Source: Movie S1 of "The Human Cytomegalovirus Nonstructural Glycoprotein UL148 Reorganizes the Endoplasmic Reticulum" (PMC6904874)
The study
UL148 is a viral glycoprotein that resides in the endoplasmic reticulum (ER). The authors study how UL148 relates to the organisation of the ER, both in infected cells and when UL148 is expressed on its own. A related rhesus cytomegalovirus protein, Rh159, serves as the comparison and is filmed separately.

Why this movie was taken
It follows UL148 in live cells without infection. The cells are human ARPE-19 epithelial cells (the i148GFP population) carrying a doxycycline-inducible UL148 fused at its predicted C-terminal cytoplasmic tail to enhanced GFP. Green is UL148-GFP; there is no other marker. Expression was induced with 100 ng/ml doxycycline; no inhibitor is mentioned for this movie. Single panel, Nikon SIM-E microscope, 60× oil objective. The caption gives 2 to 19 h after doxycycline; the printed acquisition clock runs from about 0:57 to 18:02 (h:min), so it appears to lag time after doxycycline by about 1 h. The frame interval is not stated (about 5 min, judging by the clock and frame count). Scale bar 50 µm.

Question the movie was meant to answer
Where in the cell is UL148-GFP seen after induction, and does its distribution change over time, and if so how?

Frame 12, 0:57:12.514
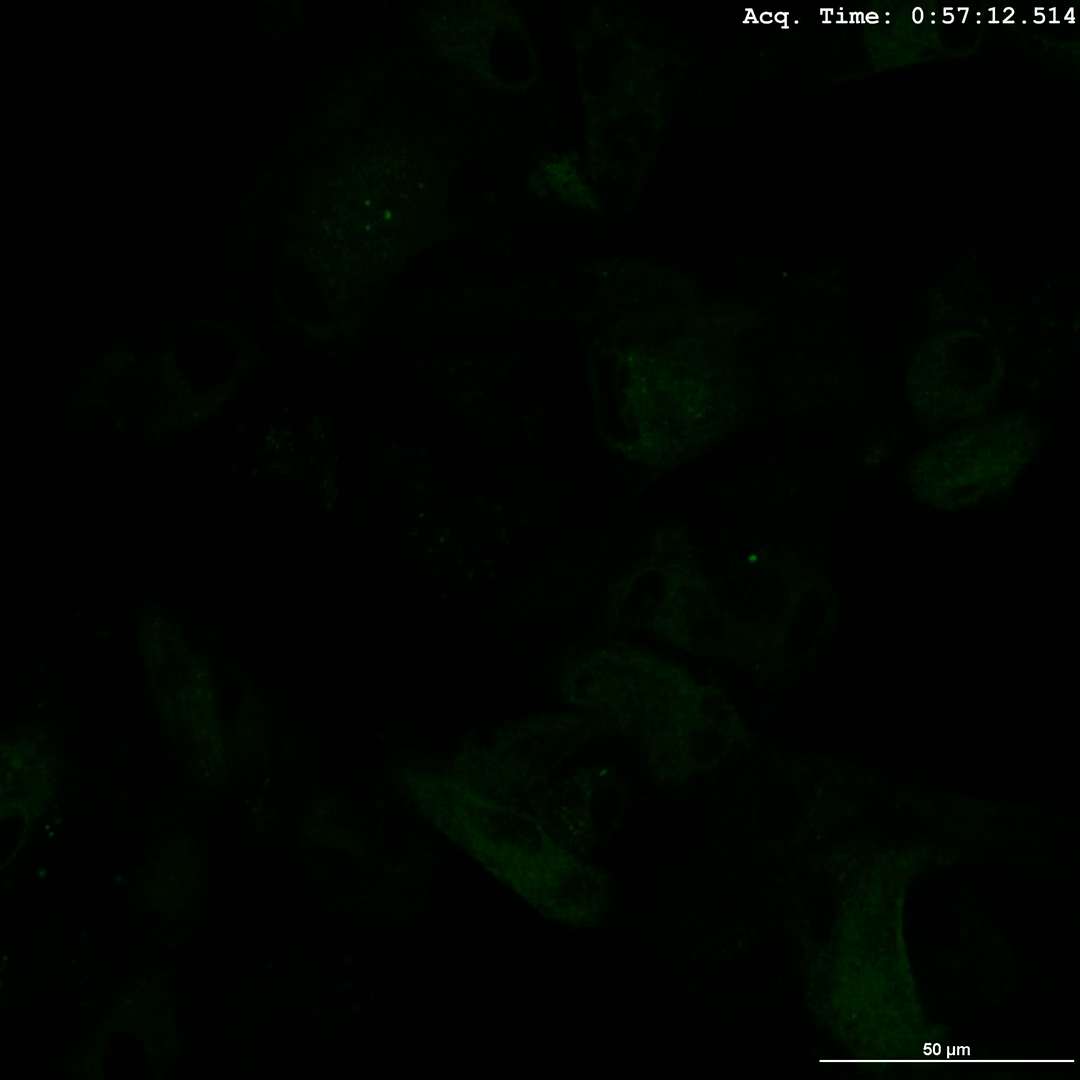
These retinal pigment epithelial cells have just begun making UL148, a viral membrane glycoprotein that they would normally meet only during HCMV infection. Doxycycline switches on the transgene, ribosomes insert the protein into the ER membrane, and the predicted topology puts its glycosylated domain in the lumen and the GFP on the cytoplasmic tail. The ER is one continuous membrane of nuclear envelope, sheets and tubules, so a freely mobile resident protein should spread through all of it. With no other viral proteins present, the experiment asks whether UL148 alone keeps that distribution as it accumulates, or gathers into particular parts of the ER.

At about 2 h after induction, UL148-GFP is scarce, visible mainly after brightening. It already has an ER-like pattern: thin rims mark the nuclear envelope around dark nuclei, and a fine, grainy meshwork fills the cytoplasm, densest beside the nucleus in the central cell. Expression differs between neighbours, probably reflecting uneven transgene induction. Small puncta sit in several cells, including some with almost no reticular signal. They were already there in the first frame and became fewer over this first hour while the reticular signal rose, so they are probably lysosomal or lipofuscin autofluorescence rather than early UL148 clusters, although no second marker separates them. Large UL148 accumulations are not evident yet.

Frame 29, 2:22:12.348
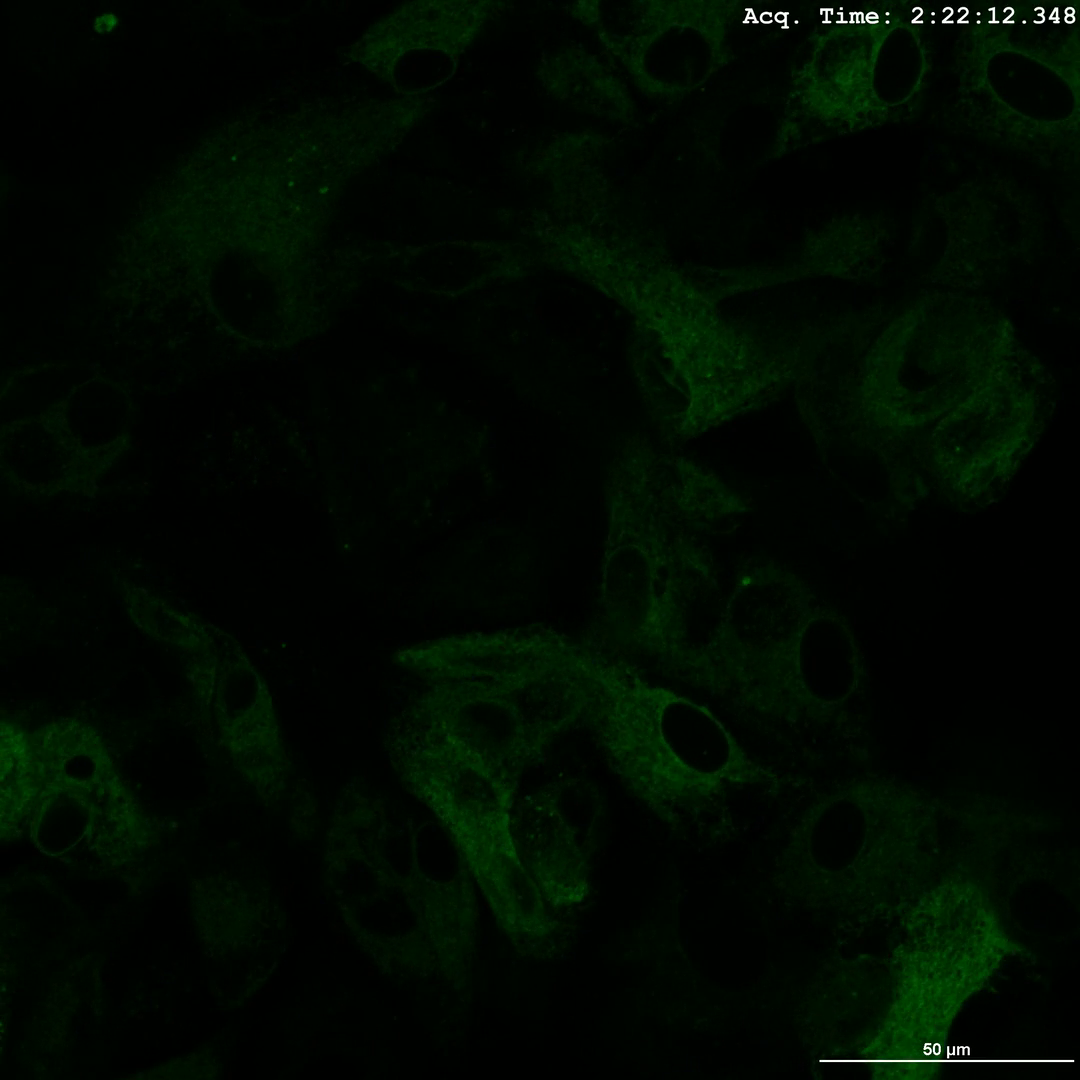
The cells are making UL148 faster than they lose it, and the new protein is still spreading through the whole ER rather than collecting in one part. At matched brightening the signal climbs gradually in most cells, consistent with ongoing translation plus the lag while GFP matures. Nuclear envelopes now stand out as continuous rims, most clearly in the bright cell below centre, whose ER runs from a dense perinuclear mass, probably stacked or overlapping sheets, into fine tubules at the cell edge. A slight focus change may sharpen some rims. Neighbours still differ widely in expression, and several cells shift and change shape.

The puncta have not grown or multiplied as UL148 rises. Those in the dimmest cells stay faint while reticular signal increases around them elsewhere, which favours autofluorescent lysosomes over early UL148 clusters, though it does not prove it. If UL148 reorganises the ER, it probably needs a higher concentration or more time than this, roughly 3.4 h after induction.

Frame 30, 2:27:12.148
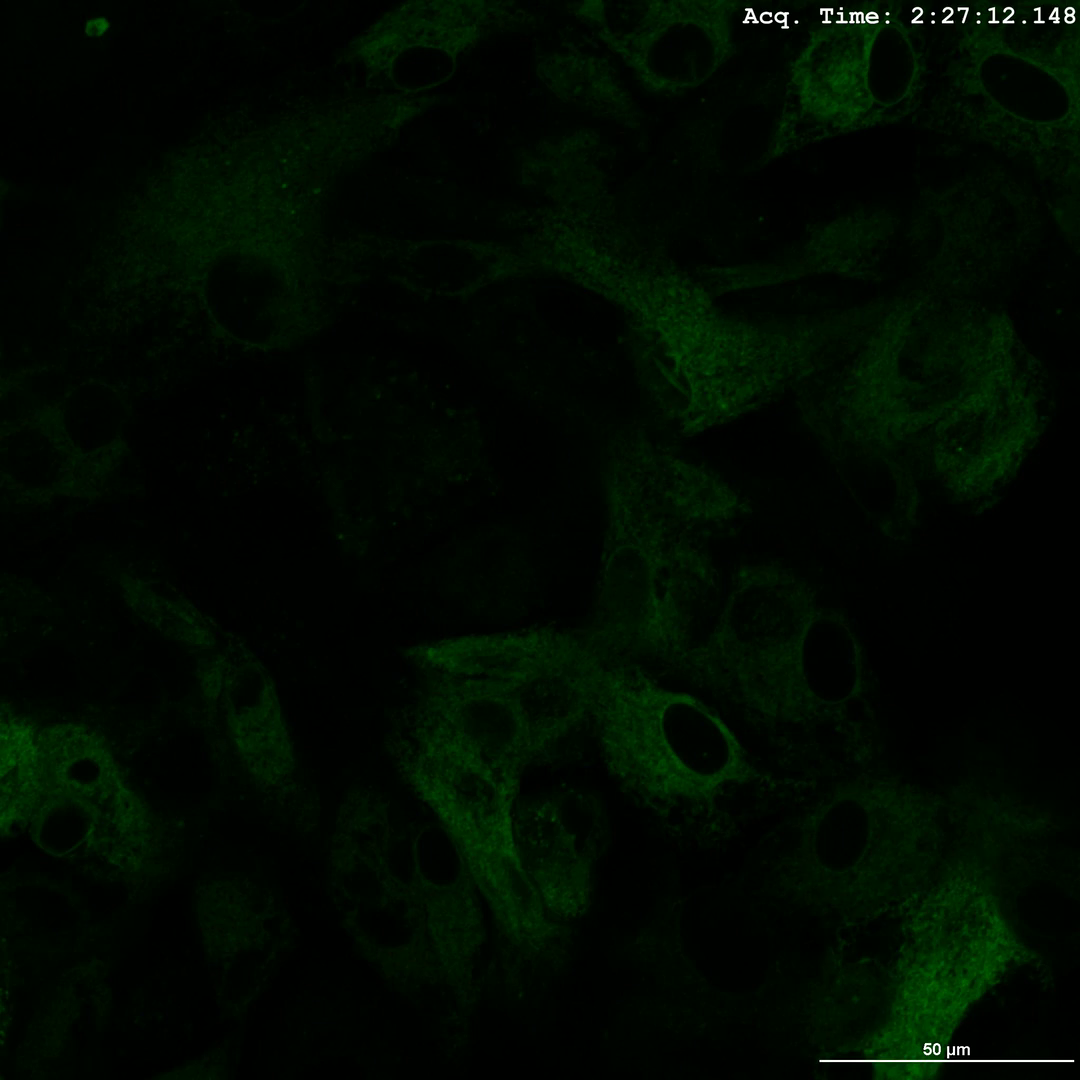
UL148 stays distributed through the whole ER over these five minutes, with no visible move into clusters. Expression levels look much the same as before, as expected when a protein builds up over hours. Nuclear envelopes and the perinuclear-to-peripheral meshwork persist. In the bright cell below centre, the fine ER at the lower margin has changed its pattern slightly. Living ER tubules are known from other work to extend, slide and fuse within seconds to minutes, so this is probably ordinary remodelling along with slight cell movement or refocusing, not an effect of UL148.

One bright punctum beside a nucleus just above that cell is no longer evident, while the surrounding reticular signal remains. It has accompanied this cell since the first hour, when UL148 was still scarce, and fine ER sharpens across the field in the same frame, so it has more probably slipped out of focus than dissolved or been exported. Its loss from one frame therefore says little; its early presence is the better reason to doubt that it is a UL148 assembly.

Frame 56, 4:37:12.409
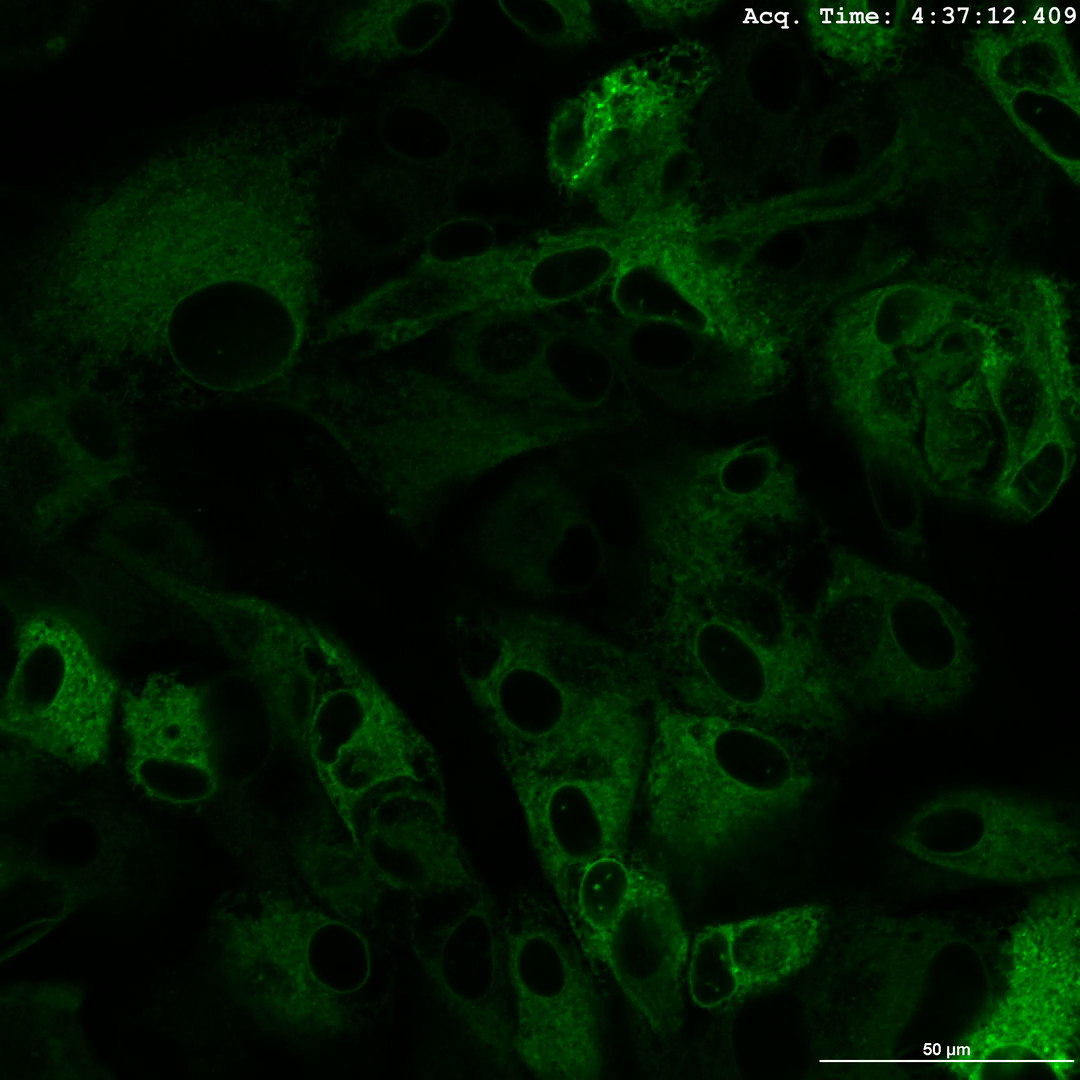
UL148 keeps accumulating throughout the ER, and in one cell it has now begun to concentrate unevenly. In most cells the perinuclear meshwork and nuclear envelope brighten steadily together, so new protein is still entering a continuous ER. The cell near the upper centre differs: it was dim at first, brightened from about 3.5 h on the clock, and now has intense patches and beads beside a coarse network with dark gaps. UL148 may be self-associating or drawing ER membranes together there, though cell compaction, overlapping membranes or stress could look similar.

Amount alone does not seem to decide this, because the strongly expressing cell at the lower right remains finely reticular. A compact pair of cells to its left also has brighter rims and patches, but a probable late focus shift sharpened many nuclear envelopes. Spots inside several nuclei may be envelope infoldings. The early puncta in the large upper-left cell are no longer evident, so they did not seed these patches.

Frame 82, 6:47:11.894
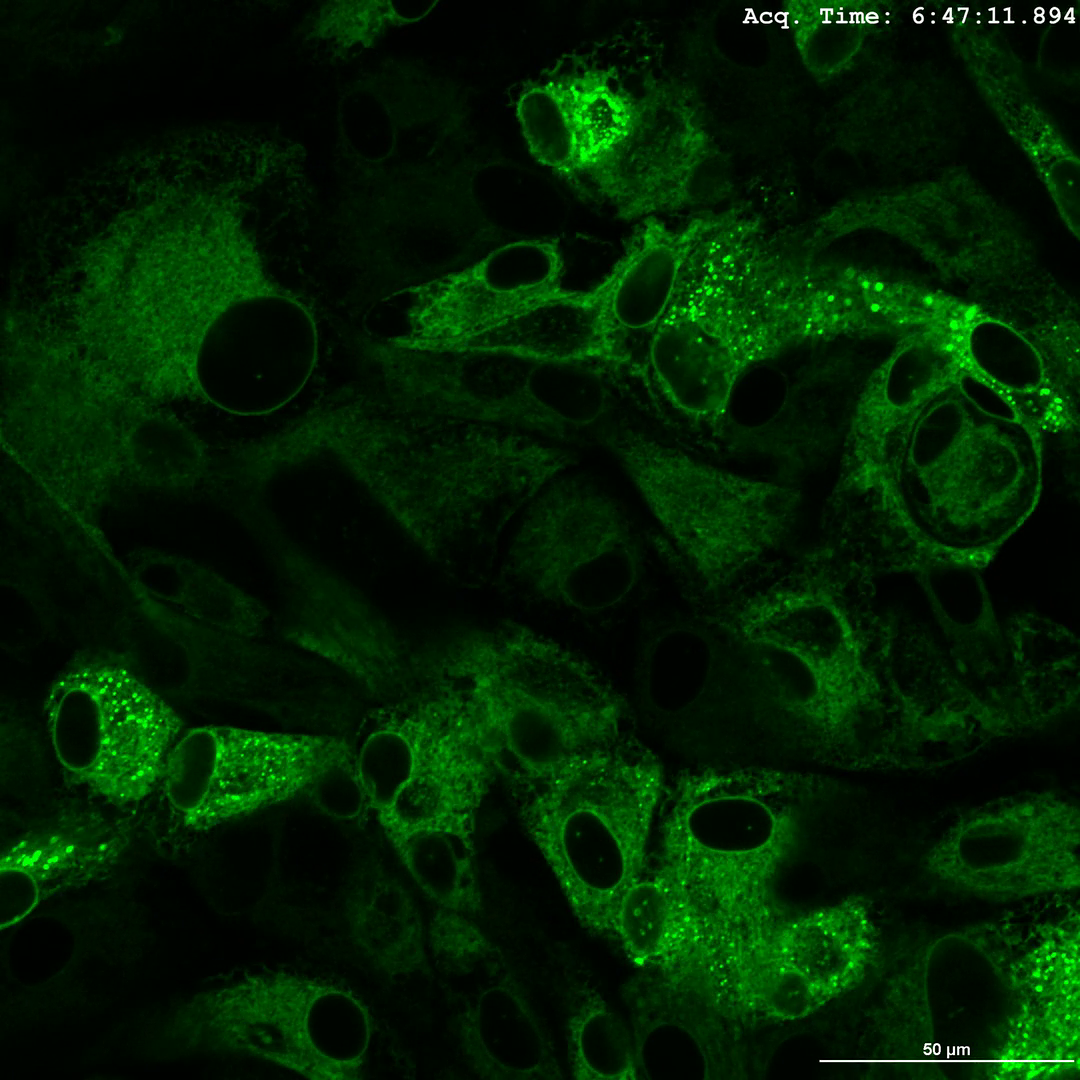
UL148 is now gathering into discrete bodies in many cells, while a diffuse pool still fills the ER and nuclear envelope. The left-hand cell shows the order: small foci appear within the meshwork by about 5 h on the clock, then brighten and enlarge over the next hour or more. Its neighbour follows later with finer foci. Clusters also fill the cells between upper centre and the right edge, and the strongly expressing lower-right cell has become beaded. My earlier argument that amount does not decide this is therefore weakened: that cell may simply have lagged.

This resembles self-association above a local concentration, perhaps with UL148 drawing ER membranes together. The large upper-left cell, moderately bright but still smooth, fits that idea, though cell state may matter too. The upper-centre cell's patches fade and then return beside its nucleus, but the nucleus leaves and re-enters view at the same times, so this is largely a changing focal slice. Near the right edge, one cell surrounds a rounded neighbour that has its own nucleus and reticular ER, with a dark gap between them, which suggests engulfment. Without other markers, lysosomes, autophagic bodies or exported vesicles remain possible for the UL148 bodies, and GFP could contribute to clustering.

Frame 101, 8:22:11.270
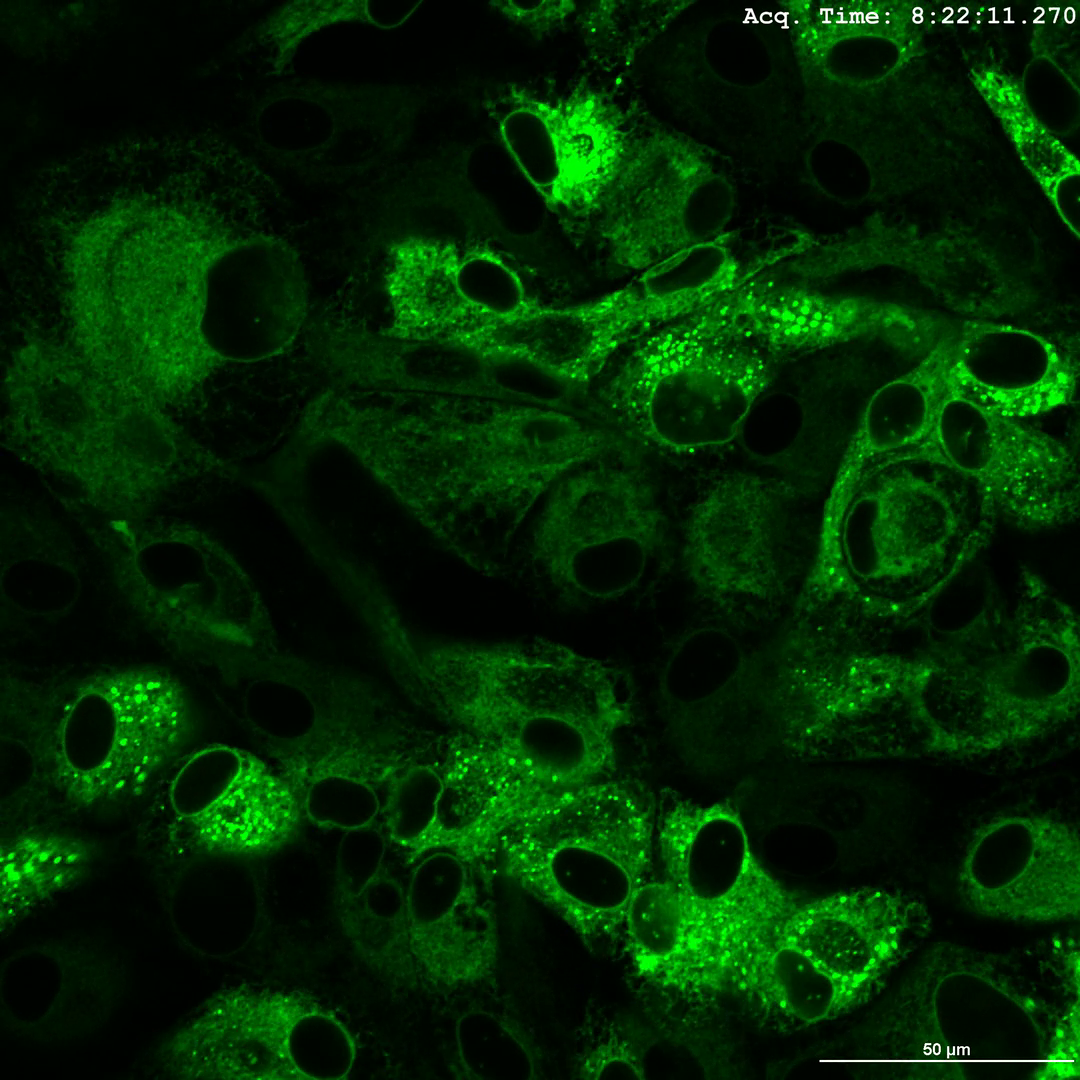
UL148 is spreading its clustered state to more cells, while the bodies in cells that clustered early become larger and more crowded. The left-hand cell now holds discrete bodies against a dimmer reticular background and a weaker nuclear rim, suggesting that its mobile ER pool is partly drawn into them, although a focal shift could also weaken the rim. Its neighbour's fine foci thicken into a packed group as the cell rounds up. Below centre, cells that were mostly reticular turn granular, and the elongated upper-right cell brightens into patches.

Beside the lobed nucleus, scattered bodies regroup into dense clusters over roughly the last hour, many still individually distinct. This is probably transport and crowding, perhaps with some merging, but individual bodies cannot be followed well enough to show fusion. Several clustered cells keep clear nuclear rims, so UL148 still occupies continuous ER. The large upper-left cell remains smooth, consistent with a concentration threshold or a difference in cell state.

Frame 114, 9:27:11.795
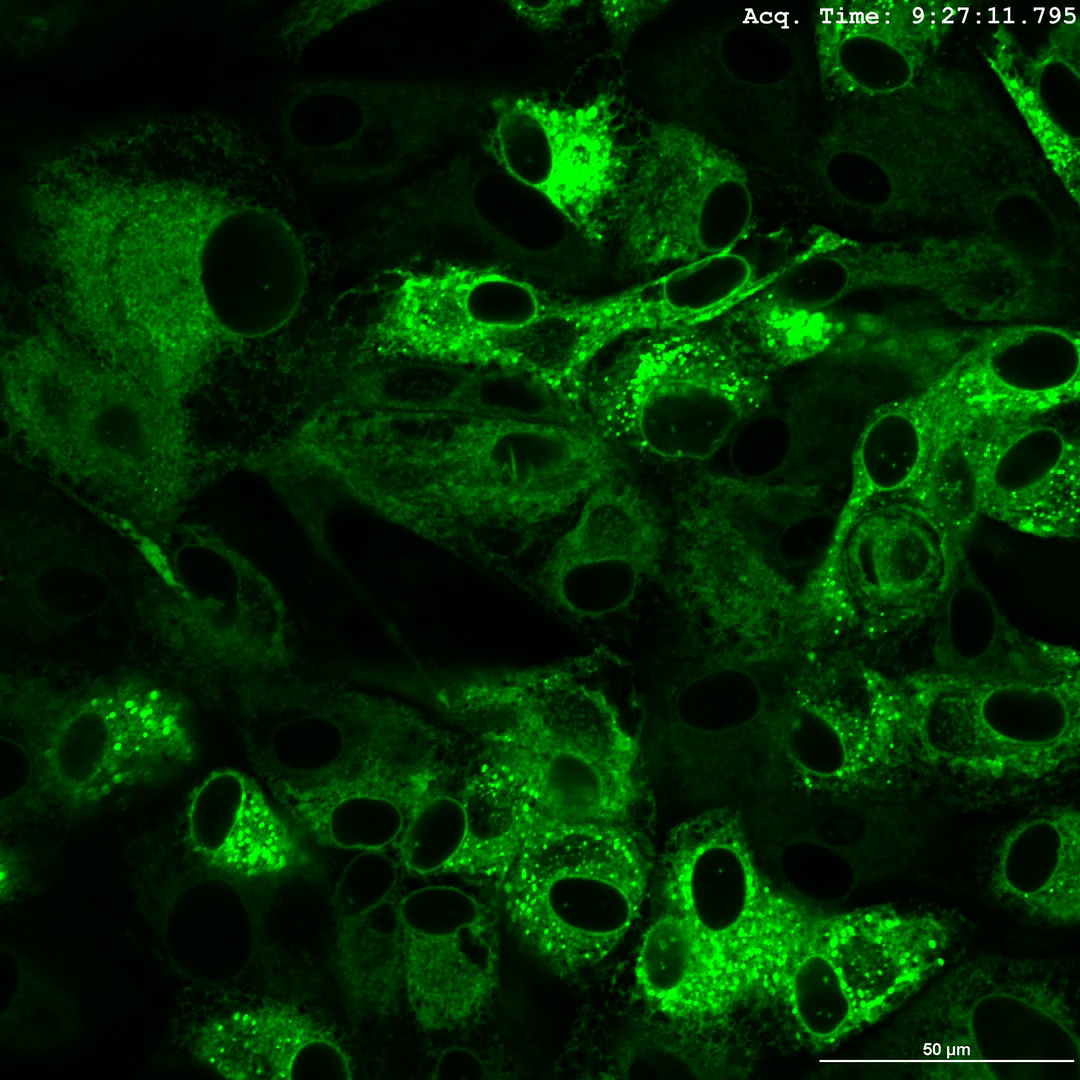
UL148 is now mostly consolidating bodies it has already formed, while a few more cells begin to cluster. Below centre, the bodies sharpen over the hour into bright, separate foci around a nucleus whose rim stays crisp, and the reticulum between them persists. Its lower-right neighbours carry larger, rounder bodies, some out at the cell margin, so growth does not require gathering at the nucleus. The lower-left cell, previously granular, now shows distinct bodies too.

Near the lobed nucleus, one scattered group draws together into a compact mass, mainly in the first 45 minutes or so. Transport along the cytoskeleton or retraction of that part of the cell could do this; fusion remains unproven. In the left-hand cell, bodies bunch to one side of the nucleus, but its hazy interior suggests the focal plane grazes the nuclear surface, so I would no longer read its weak rim as depletion of the ER pool. The large upper-left cell is still free of large bodies, so the response remains cell-dependent.

